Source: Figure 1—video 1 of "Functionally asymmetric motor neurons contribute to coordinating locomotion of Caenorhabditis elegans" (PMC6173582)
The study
The authors examine the AS motor neurons, a class of cholinergic motor neurons in the ventral nerve cord for which functional data were lacking. They activate, inhibit or ablate these cells and record behaviour and calcium.

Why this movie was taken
It shows one young adult worm crawling freely on an agar plate before and during light activation of the AS neurons. The worm expresses channelrhodopsin-2 (ChR2), a light-gated channel that depolarizes neurons, restricted in the ventral cord to AS neurons. It was raised with all-trans retinal, the cofactor ChR2 needs. A tracker directs 470 nm light (1.8 mW/mm2) to chosen body segments; the stated protocol is 20 s without blue light, then 20 s with it (segments 3–10 of 11 for whole-cord stimulation). The label "Blue light on" marks illumination. Single greyscale panel, worm dark; no fluorescence signal is displayed. Playback is 3x (75 f/s). No scale bar or clock is given; dorsal and ventral sides are not labelled.

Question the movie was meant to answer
Does depolarizing the AS neurons change the worm's posture or crawling, and if so how?

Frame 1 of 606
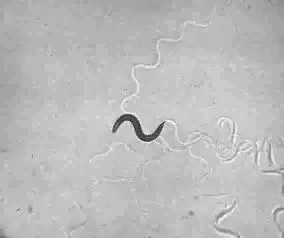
The worm's body wall muscle is at rhythmic work here, bent into one dorsal and one ventral curve of similar depth. The animal lies on its side, so dorsoventral bends appear in the plane of the agar, though nothing in this frame tells us which side is which. Alternating bends come from muscle on one side contracting while the opposite side relaxes. From other work, cholinergic A neurons (backward) and B neurons (forward) excite dorsal or ventral muscle, and GABAergic D neurons, driven by cholinergic cells, relax the opposing side. Premotor interneurons such as AVB and AVA select direction, and proprioceptive feedback helps carry the wave along the body.

The eleven AS neurons are asymmetric: they synapse onto dorsal muscle, with no ventral AS partner, and also contact VD neurons, which inhibit ventral muscle. ChR2 will depolarize them together, testing whether that wiring biases posture or disturbs the wave.

No light label is present, so this is the baseline. The blunt end is probably the head and the tapered end the tail. The groove running back from the tail continues the body's sinusoid, which suggests forward crawling, each segment following the one ahead, but a single frame cannot show direction.

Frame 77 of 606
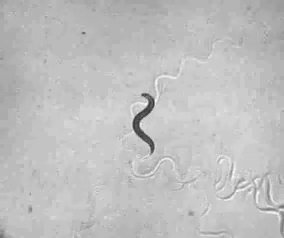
Without blue light, the worm makes a brief reversal, a deep turn and then a forward run on a new heading. It crawls forward for only about a quarter of a second, then backs along its own groove, tail leading, for little more than half a second and about a third of a body length. As forward waves resume, the head swings round until the anterior body forms an open C, and the worm crawls away roughly perpendicular to its former heading, drawing its tail out of the groove.

In other work, backing engages AVA and the A neurons, and forward runs engage AVB and the B neurons; head and neck motor neurons such as SMD and RIV shape the turn between them. Very deep spontaneous turns are biased to the ventral side (PMC5030097), so the inside of this C is probably ventral. Short reversals more often end in shallow bends (PMC3614513), however, and one turn cannot settle it.

The baseline motor system therefore already reverses and bends deeply, but quickly restores alternating curves. A light effect would need to outlast or differ from such a turn.

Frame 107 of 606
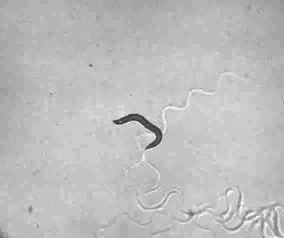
The worm crawls forward without blue light and steers gradually, curving its path without another reversal. The bend behind the head stays nearly fixed on the agar while the body threads through it, so it ends up near the tail. Along the body, that is a contraction wave passing from head to tail, the forward pattern that other work assigns to B neurons, with AVB input and proprioceptive coupling.

The head first extends to one side, beginning the new heading. Progress then slows from roughly 0.5 to 0.3 body lengths per second, without stopping, as the head flexes and partly straightens. The head and neck circuit is probably sampling or adjusting course here. By the end, the anterior and posterior bends curve toward the same side, opposite to the inside of the earlier C, with almost no opposing bend between them. That is consistent with steering by unequal dorsal and ventral bending.

Baseline crawling therefore already includes brief asymmetry and slowing. An AS-driven bias would have to be stronger or more persistent, and timed to the light.

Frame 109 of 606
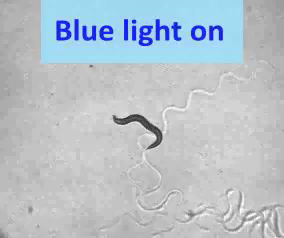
Blue light has just come on, so ChR2 should now be passing cation current and depolarizing the AS neurons along the lit part of the cord. The trunk shows no response yet: its anterior and posterior bends keep the same depth and place, and the tail has crept forward only slightly, in line with the slow progress before. ChR2 opens within milliseconds, but acetylcholine release, muscle contraction and bending against the agar take longer, so two frames probably catch mainly that delay.

Only the head changes. The nose flexes sharply to the side opposite those two body bends, adding a short counterbend in front of them. Under the stated protocol, light spares the foremost segments, and the head has its own motor neurons, so this could be an ordinary head swing continuing the earlier flexing. Part of its abruptness may be the compressed image refreshing as the label appears. It cannot yet be assigned to AS neurons; a direct effect should appear as a lasting bias along the trunk toward one side, predicted to be dorsal.

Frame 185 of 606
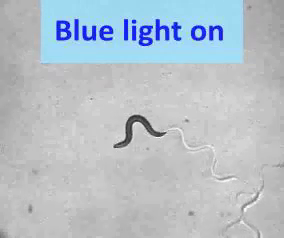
Forward crawling survives AS depolarization and even picks up: dorsal and ventral muscle still contract in turn, the bends pass from head to tail, and speed rises from about 0.3 to 0.6 body lengths per second or more within roughly a quarter of a second of light. AS drive or arousal by blue light could cause this, but the worm had run as fast before light, so it may simply be ending its slow phase. The nose flexion seen at light onset grows into a full bend and travels back along the trunk, which supports an ordinary head swing starting a new wave. No reversal or stall follows. B neuron drive and proprioceptive coupling probably still set the rhythm, with AS output added to it.

A candidate bias appears only at the end, when the midbody bends into a deep arch toward the same side as the two trunk bends at light onset, flanked by shallower counterbends. Tonic AS excitation of dorsal muscle, with VD-mediated relaxation of ventral muscle, could produce this, which would make the inside of the arch dorsal. Ordinary steering remains possible, because a similarly sided bend passed earlier and gave way to fairly balanced curves. Persistence over further waves would separate the two.

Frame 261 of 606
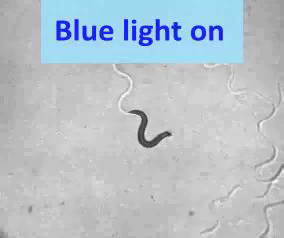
The AS-stimulated worm now shows a persistent bias: its muscle bends more strongly toward one side, wave after wave, so forward crawling curves into a loop. The arch noted earlier passes to the tail, and three further bends toward the same side follow it, ending in the deep anterior bend seen now. The opposing bends are mostly shallower than these, yet about as deep as just after light onset; it is mainly the inward bends that have deepened. The worm's heading turns through about 130 degrees without a reversal or stall.

This fits AS acetylcholine adding to dorsal contraction, superimposed on a rhythm that probably still comes from B neurons and proprioceptive coupling; weakening of ventral contraction by VD GABA release is less evident. The inside of the loop would then be dorsal. It is opposite to the inside of the deep post-reversal turn, which was probably ventral, so that turn supports the inference without proving it. Because new bends begin near the head, which the stated light pattern spares, voluntary steering may contribute. The repetition strengthens the earlier candidate bias, but gradual steering also occurred at baseline, so this one animal cannot settle the cause.

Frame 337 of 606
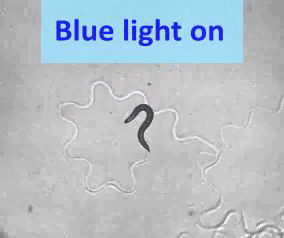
The worm keeps its forward rhythm but not its left-right balance, and its one-sided bending now carries it round to meet its own earlier groove, closing a loop. Three more bends toward the inside form near the head. The first two travel back to the tail, with shallower opposing bends between them. The third deepens sharply just after the head reaches the old groove, folding the anterior body into a hook that points back into the loop, so the worm does not pass on across the groove.

AS depolarization therefore probably shifts the balance between dorsal and ventral muscle without locking it: ventral muscle still contracts enough for waves to propagate, and the worm neither reverses nor coils. Since light onset the heading has turned through nearly a full circle. A bias lasting a whole circuit exceeds the steering seen at baseline and makes a passing course correction less likely. The final hook is less clear evidence, since contact with the groove could have prompted an extra head turn. That the inside is dorsal remains an inference from AS wiring and from the opposite, probably ventral, turn at baseline.

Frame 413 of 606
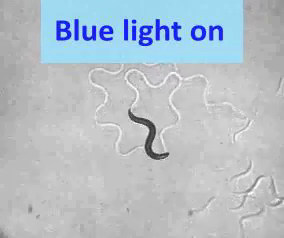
The AS-stimulated worm keeps its one-sided bending well past the first circuit and starts a second, tighter loop nested inside the first. The hook seen at the old groove passes back to the tail as an ordinary wave. Three more bends toward the same side follow it from the head, the first a deep arch through the midbody, and together they turn the worm through more than another half circle. These bends form while the head is inside the loop, mostly clear of old grooves, so groove contact alone does not explain the turning.

Opposing bends still form and travel back, the first of them quite deep, so ventral relaxation through VD neurons, if it is at work, must be partial. ChR2 current usually falls from its peak to a plateau, and that plateau may be enough to sustain the bias. Blue light itself can make worms flee, but would not obviously favour one side; a retinal-free control, not shown here, would test this.

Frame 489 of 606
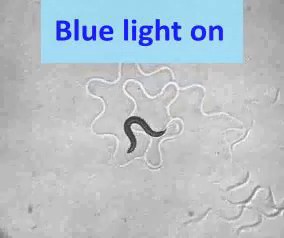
The light-activated worm now exaggerates its one-sided bending without losing the forward wave. Two very deep bends toward the inside form in succession: a U behind the head, then a curl so tight that the anterior body almost closes on the tail. Both pass backward and leave by the tail, and a third arch now fills the front half. Together they turn the worm roughly three quarters of a circle, carrying the head across its fresh groove and closing the smaller loop.

Muscle on the presumed dorsal side is therefore probably contracting more strongly or for longer, yet it still relaxes in time for the next bend. The opposing bends remain, the latest clearly formed, so VD-mediated relaxation of ventral muscle would again be incomplete. The curl resembles an omega turn, but no reversal precedes it, and its inside is opposite to that of the deep turn at baseline. Spontaneous omega turns are usually ventral (PMC5030097), so if that baseline turn was ventral, this curl is dorsal and not a classical omega turn. Without a visible vulva to mark sides, a contribution from the head circuit remains possible.

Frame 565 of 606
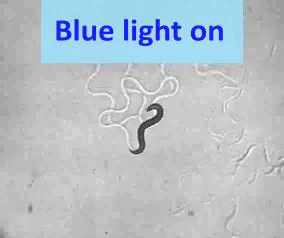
The AS-stimulated worm keeps its one-sided bias without contracting into a coil. The arch seen earlier leaves by the tail, and three further deep bends toward the inside form at the head at fairly even intervals, the last being the present hook. The first two travel back along the trunk, separated by clear but shallower opposing bends. Forward crawling therefore turns through well over half a circle, bringing the head back to the grooves of the smaller loop.

The previous extreme curl thus looks like a peak in a variable bias rather than the start of progressive tightening, and the repeated deep bends make a single omega turn a poor explanation. Sustained AS depolarization probably adds to presumed dorsal contraction in each cycle, while the B-neuron rhythm and proprioceptive coupling still let that muscle relax and the opposite side contract. Several bends are already deep close to the head, so head-circuit steering or proprioceptive feedback may amplify the trunk effect; the movie cannot separate these.

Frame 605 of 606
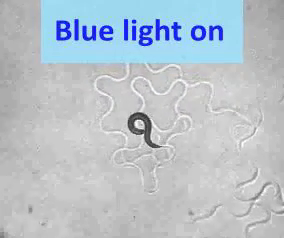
The AS-stimulated worm bends to the inside again, so strongly that its anterior body curls into an almost closed ring with the head against its own trunk. First the preceding hook travels backward and leaves by the tail, while a substantial opposing bend forms at the head and moves into the trunk. The new curl then deepens as forward progress slows to about half. This return of extreme curling weakens the earlier reading of a single peak: the bias still varies, but the recent bends are deeper than those soon after light onset.

AS depolarization therefore probably strengthens presumed dorsal contraction while the alternating rhythm persists. The head circuit, or proprioceptive feedback near the head, may deepen this last curl. It resembles an omega turn, although no reversal preceded it and it closes on the side opposite to the deep turn at baseline.

The movie ends with the light still on, so recovery is untested, and the baseline shown is much shorter than the lit period. Bias is clear in this animal; its dorsal direction remains inferred, from AS wiring and from that opposite, probably ventral, turn.

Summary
Crawling depends on dorsal and ventral muscle contracting alternately in waves that travel along the body. Other work assigns forward waves mainly to B neurons, AVB input and proprioceptive coupling. AS neurons excite dorsal muscle and can relax ventral muscle through VD neurons. Times assume 25 recorded frames per second, as the playback rate implies; with no clock they are approximate.

Before light (frames 1–107, about 4 s), the worm crawled forward briefly, reversed for little more than half a second, turned deeply, ran forward, steered and slowed. Light came on by frame 109 and stayed on to the end, about 20 s. The worm sped up at once and forward waves continued through frame 185 (3 s of light), when one deep arch hinted at bias. By frame 261 (6 s), repeated one-sided bends were curving the path. The worm closed a loop by frame 337 (9 s) and a tighter one by frame 489 (15 s), curling deeply on the way. At frame 605 (20 s) its anterior body formed an almost closed ring. Opposing bends persisted between the inward ones. Under light its heading turned through about three full circles.

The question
Largely, for this animal. During AS depolarization the worm bends persistently and more deeply toward one side, so its forward crawling becomes circling, while the wave itself continues. Frames 261–605 show this best. The baseline held one equally deep turn, but it was single and bent the other way; just before light the body was already curving briefly toward the later inner side. AS output therefore probably biases the alternating rhythm without replacing it.

Dorsal is the expected inner side. No anatomical landmark confirms it, but the inside is opposite to the deep post-reversal turn at baseline, and such deep turns are usually ventral (PMC5030097). The movie does not settle cause: it shows one animal, a baseline apparently cut short of the stated 20 s, no retinal-free control and no recovery after light. Forward speed averaged about 0.6 body lengths per second under light and about 0.5 in the forward part of the baseline, which is too short to show an effect.

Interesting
1. Inward bends deepened during constant light, while opposing bends stayed about as deep as soon after onset. The heading turned at about 20 degrees per second in the first 3 s and 60–90 between frames 337 and 565. Added dorsal contraction explains this more simply than loss of ventral contraction. Because ChR2 current usually declines to a plateau, the circuit may build up or amplify the bias. Confidence is good for the deepening, low for the mechanism. Test by measuring curvature together with AS and dorsal and ventral muscle calcium during long illumination.

2. Inward bends were often already deep near the head, although the stated pattern spares the foremost segments. AS activity may reach head circuits through interneurons or proprioception; scattered light or voluntary steering could also explain it. Confidence is low. Test by lighting only posterior AS neurons while imaging head motor neurons, with and without gap junctions.

3. The worm reversed at baseline, but never moved backward under light. AS activity might favour the forward state, or this may be chance. Confidence is low. Test by comparing reversal rates with and without retinal in many worms, while recording AVA and AVB.

